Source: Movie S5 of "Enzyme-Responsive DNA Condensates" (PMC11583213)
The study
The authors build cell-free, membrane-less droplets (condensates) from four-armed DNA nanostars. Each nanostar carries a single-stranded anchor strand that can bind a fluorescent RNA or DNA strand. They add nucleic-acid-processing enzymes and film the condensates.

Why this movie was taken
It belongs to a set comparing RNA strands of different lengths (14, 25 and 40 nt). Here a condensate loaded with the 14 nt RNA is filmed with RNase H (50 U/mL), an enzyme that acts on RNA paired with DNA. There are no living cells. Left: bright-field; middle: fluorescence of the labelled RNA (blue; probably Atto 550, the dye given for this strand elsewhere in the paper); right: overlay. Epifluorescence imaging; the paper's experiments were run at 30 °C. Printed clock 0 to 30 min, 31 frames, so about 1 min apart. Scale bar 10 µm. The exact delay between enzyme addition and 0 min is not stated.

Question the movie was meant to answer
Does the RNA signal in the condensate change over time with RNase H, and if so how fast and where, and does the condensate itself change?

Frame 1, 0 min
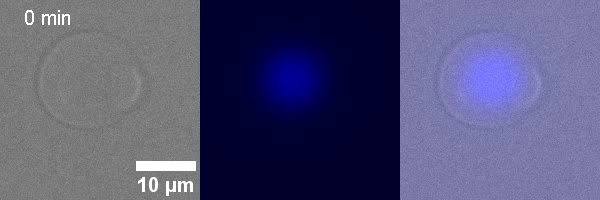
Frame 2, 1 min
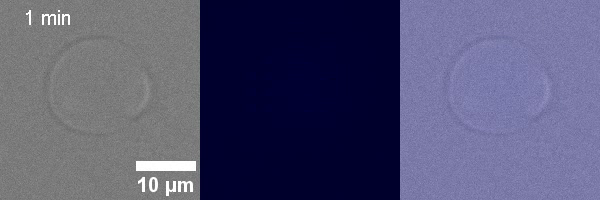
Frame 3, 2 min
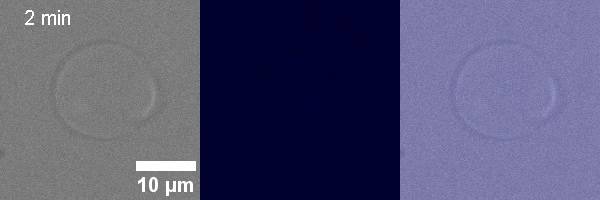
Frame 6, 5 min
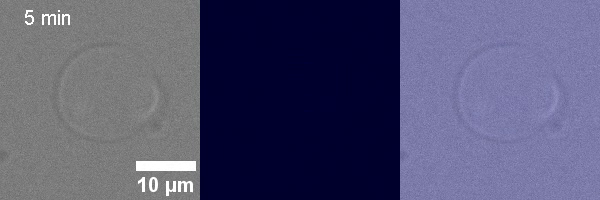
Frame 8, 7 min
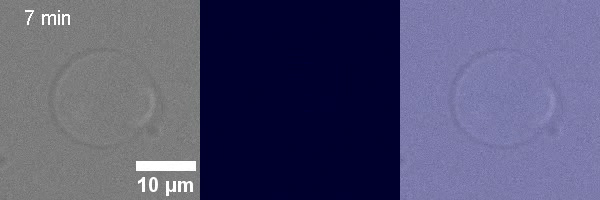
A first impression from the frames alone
The remaining core vanishes within one frame interval, leaving only a faint diffuse trace and no smaller core. Seen: the core visible at 0 min drops to about 5% at 1 min, spread through the droplet. Inference: both enzyme entry to the centre and exit of cut, dye-bearing fragments fit into about 60 s. If fragment exit over a radius near 8 µm followed simple diffusion, falling to 5% in 60 s would need an effective diffusion coefficient of order 0.4 µm²/s or more. The network is therefore open to fragments and perhaps to a protein of RNase H size. The notes report slower loss for 25 and 40 nt RNA, so length may set the release rate, for example because one cut is enough to free a 14 nt strand while longer ones need several.

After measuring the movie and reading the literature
Short RNA core disappears within one minute
In the one droplet filmed here, RNase H removes about 95% of the remaining central signal of a 14-letter RNA within one minute, faster than in one 25-letter and one 40-letter RNA movie, and the paper already plots this behaviour for many droplets.

What was not tested comes first: timing below one minute, droplets matched for size and delay, and separate enzyme entry or fragment escape. None can be had from these files, so cause and rate-limiting step stay inferred.

The droplet is a DNA network whose anchor strands hold a dyed 14 nt RNA, which RNase H cuts while it is paired. At clock 0 a core of half-width 4.5-5.0 um is left in a droplet of about 8 um radius. One minute later the centre is at 5-7% and the total at 7-10%. This is one droplet of one. It is not clipping or bleaching: without enzyme the same RNA shows no decline over 120 frames, and the paper's control curve is flat.

The diffuse trace with no smaller core is undecided. The residue is wider in both panels, and faint 25 and 40 nt cores at matched brightness stay narrow, 2 of 2. But it is five or six grey levels in one blocky frame, one minute later the two panels disagree, and the other movies also widen at the noise floor.

The 25 and 40 nt movies empty more slowly in the first minute (31% and 61-64% left). From a similar core width, 40 nt keeps 46%. A later start is still possible in part, since decay also speeds up late in those movies: 40 nt falls to 22% in its third minute. With one droplet per length, different dyes and sizes, I claim no more than a difference between these movies; the population claim rests on the paper's half-times of 0.35, 0.90 and 0.97 min.

The diffusion inference goes too far. About 0.3-0.4 um2/s is a correct lower bound, but 16 and 40 nt strands were fitted at 10-40 and 1-4 um2/s in related condensates, so fragments should leave in seconds and the movie reveals little about mobility. Counter-evidence exists: another DNA condensate is far less permeable. Whether short RNA goes faster through needing one cut or through occupying less enzyme is open; bulk curves show no clear 14 nt advantage by eye.

The source paper already contains the finding: Figure S4 appears to show this droplet and plots 123, Figure S6 gives the length ordering, and the text gives the open-mesh reason. Figures 2, 3 and S10 add no 14 nt-only digestion map. The remaining remark is that 'slightly faster' is about 2.6-2.8 fold in the paper's own figure, with a half-time below the sampling interval. Ordinary result, scored low.

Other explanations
1. Bleaching, focus or display: about 3%. Against: no decline in the 14 nt loading movie, flat 0 U/mL curve, bright-field rim stays. Equal exposure is not stated in passages read. 2. Only a later start on a common curve: about 25%. For: by eye from the plots about 20% of signal is left at 0 min for 14 nt, 50-60% for 25 and 40 nt; decay speeds up late in the other movies (40 nt per-minute fractions 0.61, 0.46, 0.22, then 0.04-0.09 at noise level; 25 nt 0.31 then 0.20-0.24). Against: from a core of similar half-width (4.5-5.0 um) 40 nt keeps 46%, 14 nt 5-7%. One droplet each; dyes and sizes differ. 3. One cut frees 14 nt, longer strands need several: about 30%. Against: dye sits at the same outer 3' site in all three, so one cut near it may free longer RNA too; bulk curves show no obvious 14 nt speed advantage by eye. 4. Longer hybrids give the enzyme more landing sites and occupy it: about 30%; consistent with E. coli RNase H1 data, untested here. 5. Length-dependent fragment exit limits: about 5%. Rivals 3-5 concern the cause of the length effect and can coexist.

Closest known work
Nearest: PMC11583213 (source, opened): same droplet, same kinetics and control, length comparison and open-mesh argument. Left over as new: only a per-droplet one-minute number and an undecided residue shape. PMC9523701 (opened): fitted diffusion of 16 and 40 nt DNA strands in related, cholesterol-linked condensates; no RNase H. PMC10275875 (opened): restriction enzymes cut DNA nanostar droplets from inside; fragment D estimated 10-100 um2/s, mesh about 8 nm; the network itself is cut. PMC12373509 (opened): arrested DNA condensates slow ssDNA about 100-fold; counter-example on openness. PMC11594918 (opened): E. coli RNase H1 on hybrids of 10-32 nt; no condensates.

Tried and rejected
Bleaching: rejected. Clipping: rejected. Background rise as released dye: rejected as codec steps. Residue as a sure sign of escaping fragments: rejected, strand mobility predicts emptying in seconds. Residue width as firm evidence of uniform loss: not accepted, because the 2-min widths disagree between panels (1.7 versus 5.0 um) and other movies also widen when very faint. Pure later-start: weakened, not excluded. Seven searches gave no separate report of this length effect in condensates.

